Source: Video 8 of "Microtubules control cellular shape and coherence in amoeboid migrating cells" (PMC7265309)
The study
The authors study how mouse dendritic cells, large and fast-moving immune cells, manage their shape while they migrate. They examine microtubules, actomyosin contraction and Lfc (the mouse homologue of GEF-H1), a microtubule-associated exchange factor that activates RhoA.

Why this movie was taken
It compares cells with and without Lfc. Left panel: Lfc+/+ (wild type) dendritic cell. Right panel: Lfc-/- (knockout) dendritic cell. Both express MLC-GFP, a fluorescent myosin light chain that reports where the contractile myosin is. The signal is inverted, so darker means more MLC-GFP. The cells are flattened under a pad of agarose and migrate along a soluble gradient of the chemokine CCL19; the direction of the gradient is not marked in the frames. Spinning-disk microscope, one image every 2 s; the printed clock is min:s and runs from 00:00 to 03:18. Scale bar 10 µm. The magenta and orange arrowheads were added by the authors to point out MLC signal. Parts of other cells may be in view.

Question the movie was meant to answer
Where is myosin light chain located in migrating cells of each genotype, and how does this change over time?

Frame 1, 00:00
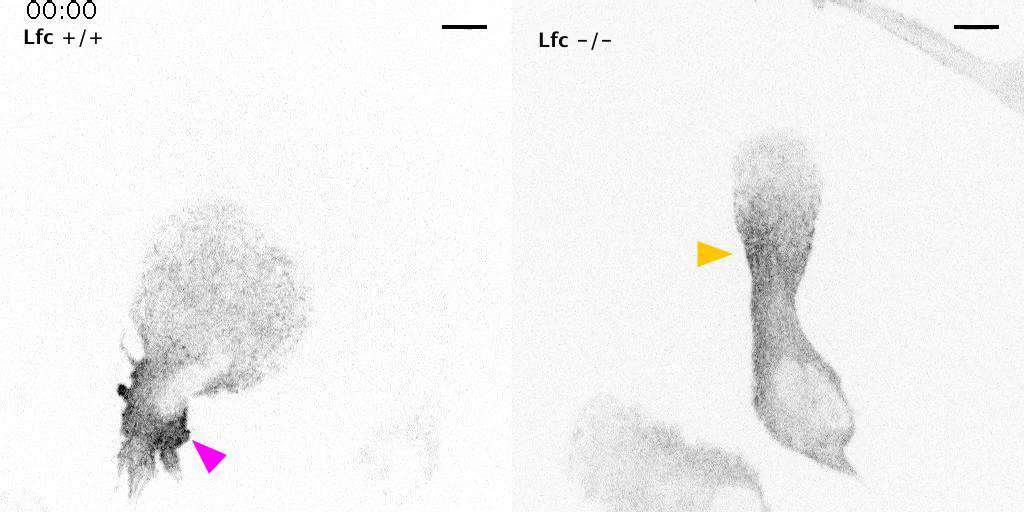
A dendritic cell crawls by pushing out a thin, actin-rich front while myosin II contracts the cortex behind it, squeezing the body forward and pulling in the tail. Myosin light chain (MLC) is a subunit of that motor, so MLC-GFP shows where myosin is gathered, though not how hard it pulls. In other work, Lfc is held inactive on microtubules and, when they depolymerise, is released to activate RhoA, whose kinase ROCK promotes myosin activity. Comparing the two genotypes asks whether Lfc determines where myosin gathers.

The wild-type cell is already strongly polarised. Its broad, fan-shaped lamella carries only sparse, speckled MLC, whereas the narrow rear is packed with it, densest at the edges and trailing into spiky projections, probably retraction fibres or a tail still attached. The pale, MLC-poor zone between them is probably the nucleus, which excludes the reporter.

The knockout cell is stretched out, with a rounded, MLC-poor tip that is presumably its front. Its MLC is spread through the neck behind that tip, with streaks suggesting filament bundles, and along the cortex flanking a pale, probably nuclear, region. The pointed rear has no comparable concentration. One frame cannot show whether this difference persists; brightness between cells may also reflect expression level.

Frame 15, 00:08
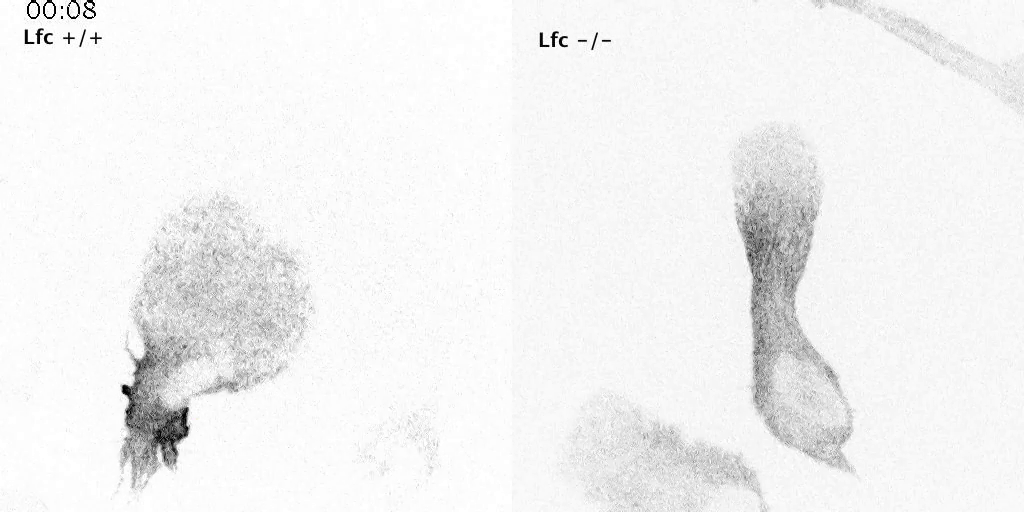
Over these eight seconds the wild-type cell draws in its rear slightly while its front creeps forward, consistent with rear contraction keeping pace with protrusion. The flanks and spikes of its trailing end move inward by about a micrometre, while MLC stays about three times denser in the tail than in the lamella. The whole cell brightens by nearly a fifth, tail and lamella alike, too evenly for a transfer of myosin to the rear; a focus change is more likely. Contraction here therefore probably uses myosin already in the tail cortex. The spiky processes remain extended behind it, so the tail has not fully released.

The knockout cell advances its MLC-poor tip by a little over 1 µm, supporting the reading that this is the front. Its pointed rear moves slightly less, so the cell lengthens only marginally. MLC stays in the neck, with streaks along the cell axis and its strongest signal on one flank about 15 µm behind the tip; no rear patch has formed. Whether this reflects a lasting failure of tail retraction is too early to say.

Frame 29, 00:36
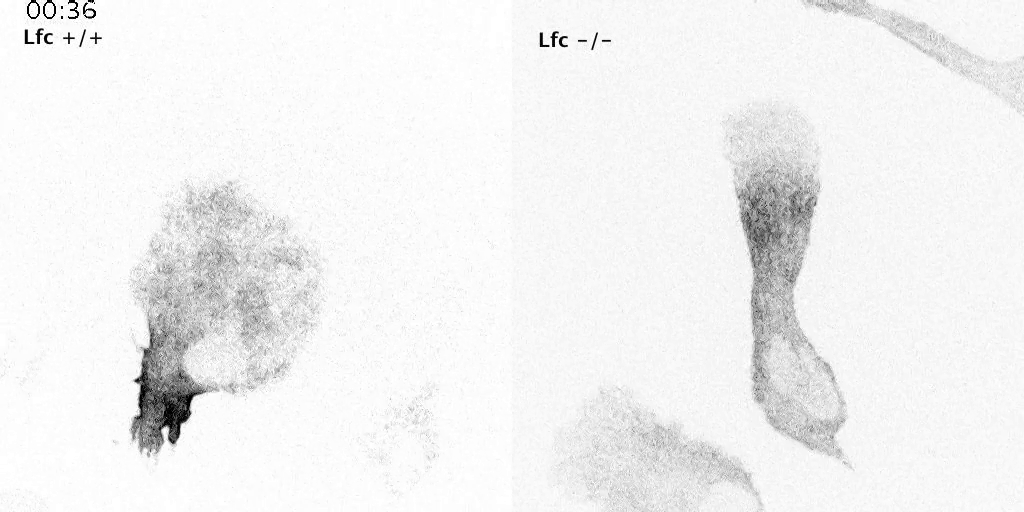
The wild-type cell is now pulling in its trailing end, by about 7 µm, and moving its probable nucleus forward, as expected if myosin contracts behind it. The spiky processes shorten gradually, and MLC, earlier in separate edge patches, merges into a dense zone filling the tail and running up one flank. The pale nuclear zone slides out of the narrow rear into the lamella's base and changes from elongated to rounded, probably because rear contraction squeezes it forward, although pulling from the front could contribute. Lamellar MLC becomes patchier, with faint clusters; whether these are myosin assemblies or thicker cytoplasm is unclear.

The knockout cell extends its MLC-poor tip by about 5 µm while its pointed rear shifts less than 2 µm, so it lengthens further. Its MLC, earlier strongest on one flank, now forms a band across the neck roughly 17 µm behind the tip, advancing a little more slowly than it, while the signal farther back thins. So myosin can still concentrate locally without Lfc, but here it gathers between the protruding tip and the nucleus rather than in the tail.

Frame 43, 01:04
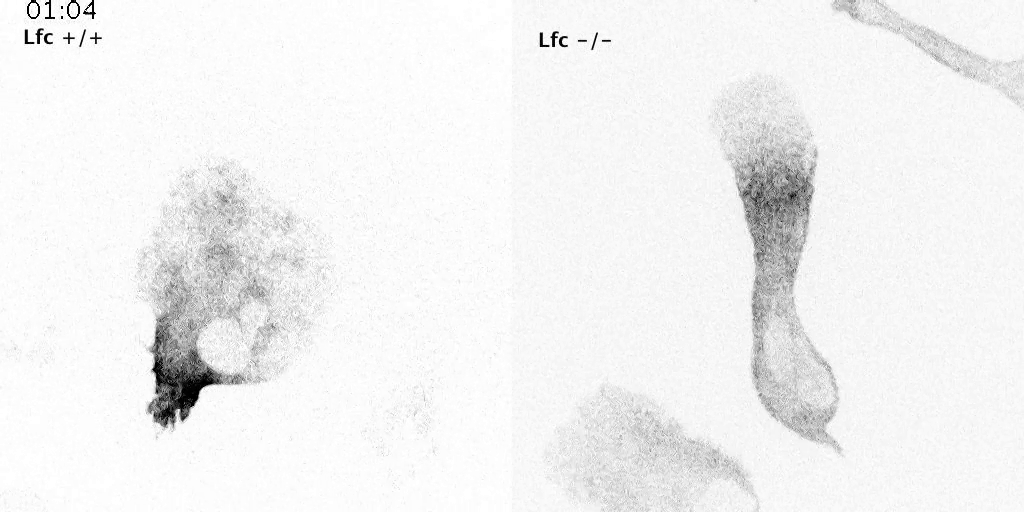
The wild-type cell keeps hauling in its tail as its front advances. The trailing spikes shorten, and MLC packs into a compact wedge that now tapers along the rear margin beneath the probable nucleus. That margin straightens, as expected of a contractile cortex under tension, though tension is not measured here. The nucleus creeps forward, and from about 00:46 a second pale lobe grows from its leading side into the lamella, where an MLC-rich patch splits around it. This could be a nuclear lobe squeezed forward by rear contraction, or a vacuole pressed against the nucleus; MLC exclusion alone cannot distinguish them.

The knockout cell strengthens its MLC band and carries it forward, though the tip advances faster, leaving an MLC-poor front almost 19 µm deep. Its pointed rear now follows at about half the tip's speed without a dense rear patch, so a complete failure to retract looks less likely; weaker cortical myosin or pull from the front could draw it in. The pale, probably nuclear, region stretches: its leading end moves about 6 µm toward the neck, roughly twice as far as the tail. The nucleus may be elongating into the neck, or cytoplasm ahead of it may be losing MLC.

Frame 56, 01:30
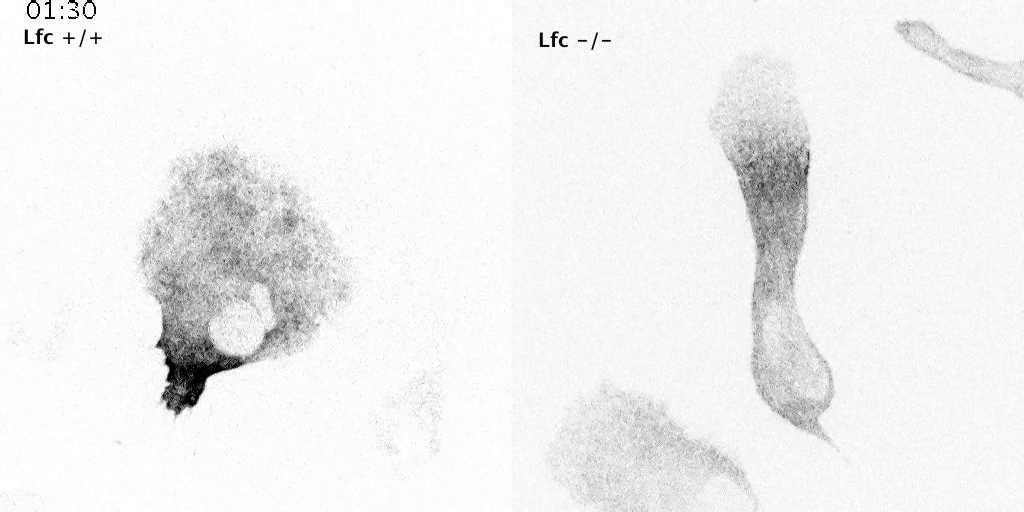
The wild-type cell continues to contract its rear. Its tail shortens into a compact, MLC-dense stub with stubbier spikes, while MLC extends as a tapering band beneath the probable nucleus. The flank above the tail bows inward, as expected of a cortex pulled taut between attachments. The lamella broadens. Its MLC signal jumps by about a quarter between 01:16 and 01:18 and rises again by 01:24, whereas the densest tail signal hardly changes; such steps are too abrupt for myosin streaming forward and probably reflect a focus change. A fine boundary now separates the second pale lobe from the rounded nucleus, making a vacuole or a deeply constricted nuclear lobe more likely than a broad nuclear bulge.

The knockout cell advances its tip by about 5 µm with the MLC band still well behind it, and a bright cortical streak forms on the flank opposite the one enriched at the start, perhaps a local contractile site. Its rear follows by only about 2 µm, so it lengthens again, while the pale nuclear region reaches further into the neck. A neighbouring cell in the knockout panel, however, withdraws its visible end steadily, with only modest MLC there, suggesting that retraction can proceed without Lfc or a strong rear accumulation.

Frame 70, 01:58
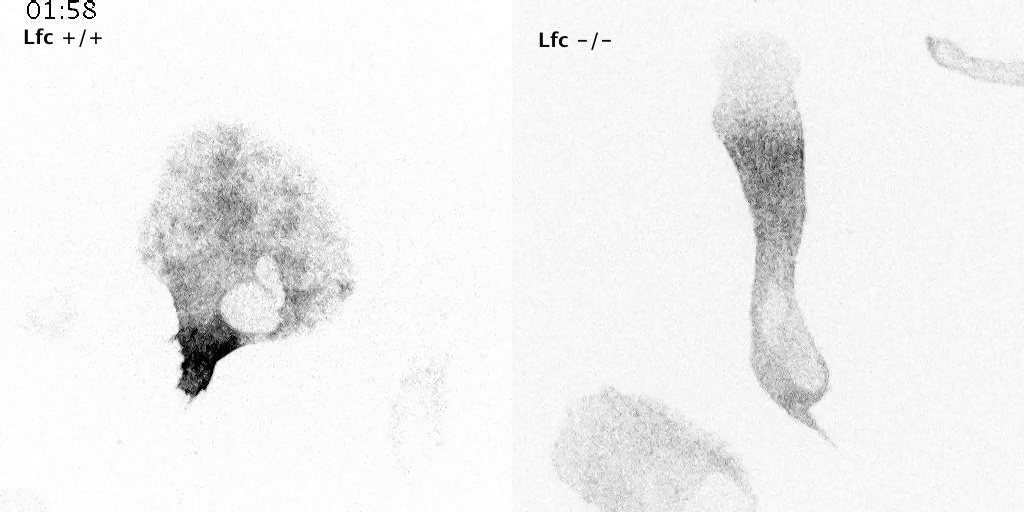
The wild-type cell continues to draw its tail forward as its front extends, though the tail now moves only about 2 µm against nearly 5 µm at the front. The tail narrows and its flank bows further inward, while MLC stays packed in the stub; the dense band no longer reaches as far beneath the nucleus, which shifts forward and away from the tail, partly in a step of about 1 µm at 01:48. A small MLC focus persists at the lamella's side edge, possibly a local contractile site. The boundary between the two pale lobes fades and they now look partly continuous around an indentation. This may favour a folded, lobed nucleus over a vacuole, but their outlines change in that same step, so a sudden slip or change of focal plane could explain it.

The knockout cell moves its tip and MLC band forward together, by about 4 µm each, so the MLC-poor zone ahead stays about 20 µm deep. The dense part of the band lengthens as its front edge advances further than its rear edge, and the flank streak persists. The pointed tail barely moves, but MLC rises in the cortex at its base to about two-thirds of the band's level. The cell still lengthens slightly: protrusion outpaces retraction. The neighbouring cell keeps withdrawing, so slow retraction is not uniform among cells in this panel.

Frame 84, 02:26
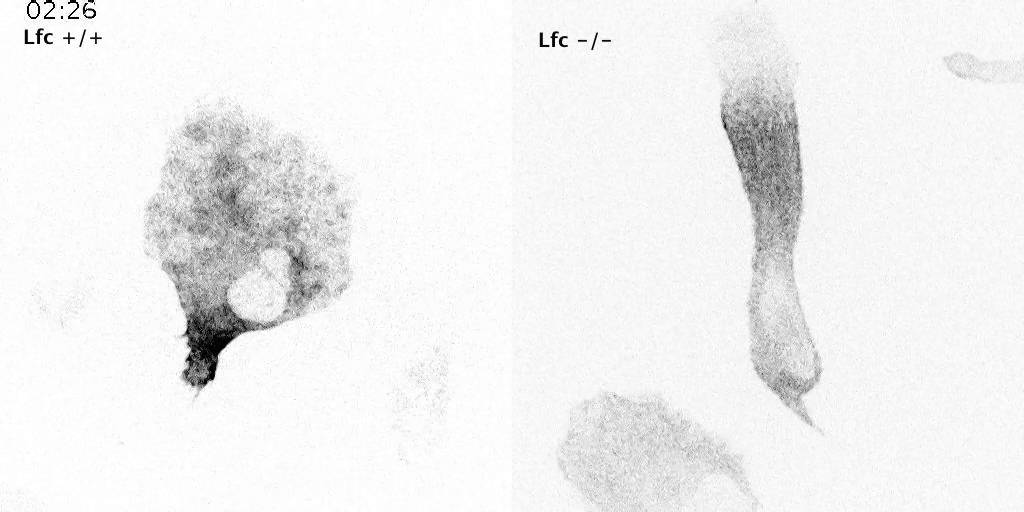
The wild-type cell now advances its front faster than it withdraws its tail, so the stub is drawn thinner while myosin stays concentrated at the rear. MLC thins in the stub's interior but remains dense at its edges and its junction with the body, consistent with myosin shifting forward or the stub emptying of cytoplasm. The rear margin beneath the nucleus straightens further, as under tension. The lamella's side-edge focus disappears after about 02:08 while MLC gathers beside the smaller pale lobe, suggesting transient lamellar assemblies, or cytoplasm crowded against the nucleus. That lobe rounds up and its boundary reappears, so a folded nucleus remains possible but unproven.

The knockout cell keeps protruding: its tip reaches the edge of the field at about 02:24, and its MLC band follows about 20 µm behind with no sign of catching up. Cortical MLC fades on the flank with the earlier streak and strengthens on the opposite one, whose shoulder smooths into a straight edge, probably local contraction; the contractile site has switched sides. The rear body moves about 3 µm, faster than before, and the MLC rim at the tail's base grows denser, though most myosin remains ahead of the nucleus. The retracting neighbour continues withdrawing even as MLC along it fades.

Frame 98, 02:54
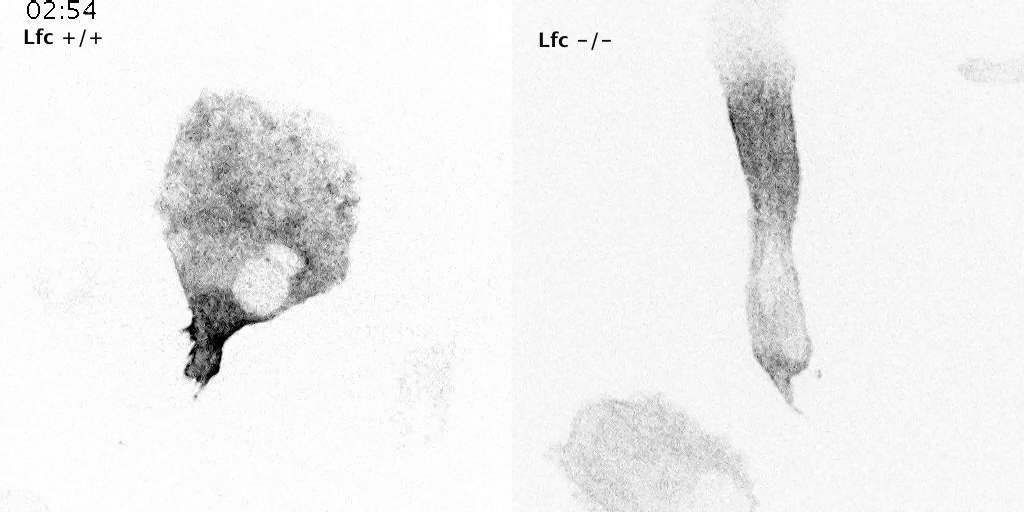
The wild-type cell holds its tail almost in place while its body narrows and its front creeps forward. The flank above the tail draws inward and straightens, as if its cortex were shortening between the tail and lamella. MLC remains dense in the stub's edges, but the dense zone also spreads forward beside the nucleus. Part of this follows a whole-cell brightness step at 02:40, probably a focus change, yet this junction gains more than the lamella while the stub does not, so myosin may also be building up where tail meets body. Lamellar MLC evens out and gathers ahead of the nucleus. The smaller pale lobe swings around the larger one's leading side; a rotating lobed nucleus or a sliding vacuole could do this, so its identity stays open.

The knockout cell now draws in its rear by about 4 µm, faster than before and about as fast as its MLC band advances. From about 02:40 a small fragment is left behind at its flank, probably membrane torn from an attachment. The MLC rim at the tail's base remains dense, at about 70 percent of the band, so rear myosin may be contributing to this retraction. The band sharpens at its rear border, leaving the nuclear region paler with fine lengthwise streaks, and its brightest cortex lines one straight flank. The tip now lies beyond the field's edge, so its advance cannot be judged.

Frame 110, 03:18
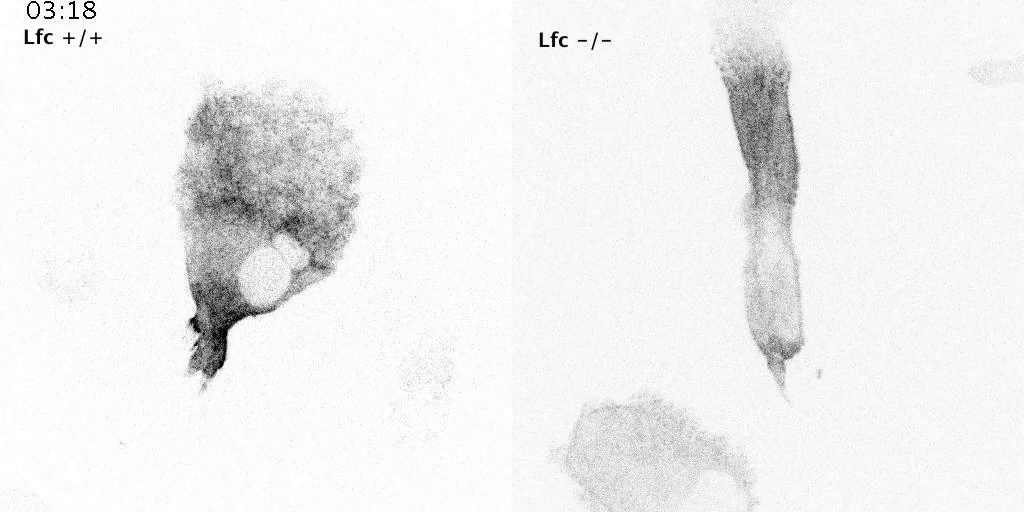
The wild-type cell keeps pulling in its sides and rear while its front creeps forward. The flank above the tail moves inward and becomes nearly straight, the opposite rear corner is drawn in, and the stub withdraws by about 1 µm, all consistent with cortical contraction. MLC remains densest in the stub, the rear margin and the zone where tail meets body, where the earlier build-up persists. Lamellar MLC gathers in an uneven arc ahead of the nucleus, leaving a paler zone behind it. The boundary between the two pale lobes sharpens again without settling what the smaller one is.

The knockout cell draws in its pointed rear while its MLC band moves forward, each by about 3–4 µm. The rim at the tail's base tightens into a compact cap about three-quarters as dense as the band, having strengthened as the rear sped up; contraction there may be helping, or the shrinking cortex may be concentrating MLC. Most myosin still lies ahead of the nucleus. The fragment left behind stays put, supporting detachment. In these two cells, Lfc loss accompanies later and weaker rear enrichment of myosin, although retraction continues; Lfc may therefore bias where and when myosin gathers rather than being essential for contraction.

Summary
A dendritic cell migrates by extending a thin front while actomyosin contracts its cortex, drawing in the rear and moving the nucleus. In other work, Lfc released from microtubules activates RhoA, which promotes myosin activity through ROCK, and in dendritic cells microtubules deliver it to the rear [PMC7900162].

The wild-type cell keeps MLC packed in its tail throughout. From 00:00 to 01:30 its tail retracts about 18 µm, separate edge patches merge into a compact wedge, and the probable nucleus leaves the narrow rear and rounds up. Retraction then slows to about 6 µm by 03:18, while MLC in the stub thins and spreads toward the body. Front and tail each move roughly 25 µm overall, so the cell lengthens little.

The knockout cell gathers MLC into a band 15–20 µm behind its MLC-poor tip by 00:36, and this band travels forward. Its tip advances about 28 µm by 02:24, when it leaves the field, while its rear moves only 10–12 µm, so the cell lengthens. Its pale, probably nuclear, region stretches from about 20 to nearly 30 µm. The rear then retracts faster, by 7–8 µm by 03:18, as an MLC rim at the tail's base strengthens.

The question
In the wild-type cell, MLC is densest in the tail and rear margin at every stage, changing from edge patches (00:00) to a merged zone (00:36), a compact wedge (01:30) and a narrow stub (02:26), then spreading to where tail meets body (02:54, 03:18). Its lamella carries weaker, shifting signal; its sudden brightenings at about 01:18 and 02:40 are probably focus changes, not myosin movements. In the knockout cell, MLC spreads through the neck at 00:00, then forms a band between tip and nucleus (00:36 to 03:18), with cortical enrichment that switches from one flank to the other. Its rear rim rises from about half to three-quarters of the band's density, so rear enrichment is late and weak rather than absent.

The movie answers clearly for these two cells, but only partly for the genotypes: one main cell each, no rescue, and no measure of myosin activity or expression level. Another movie of this study shows Lfc-GFP dense at a trailing tip, which fits a role there, but this movie cannot show that Lfc acts through RhoA.

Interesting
1. The knockout cell's myosin band follows its front while the tip advances at about 11 µm/min, faster than the wild-type front (about 8). In immature dendritic cells, front myosin enrichment is transient and accompanies slow movement [PMC4491822], so this lasting band is unexpected. Another RhoA activator may recruit myosin there, or retrograde actin flow may gather it. The band is certain; its cause is a guess. Imaging a RhoA activity sensor with labelled actin, with and without ROCK inhibition, would separate these.

2. The wild-type cell develops a second MLC-excluding lobe beside the probable nucleus from about 00:46, and its boundary fades and returns. Rear contraction may be deforming a lobed nucleus, or a vacuole may lie against it; focus changes also alter the outline. Confidence in either is low; a DNA dye plus a nuclear-envelope or fluid-uptake marker would decide.

3. The knockout cell speeds up its rear while its rear rim of MLC builds and a small fragment is left behind from about 02:40; a neighbour withdraws with only modest MLC. Tail release may depend on late rear myosin, adhesion rupture or pull from the front. Confidence is moderate for detachment, low for mechanism; adhesion and membrane markers, non-adhesive surfaces and myosin inhibition would test it.

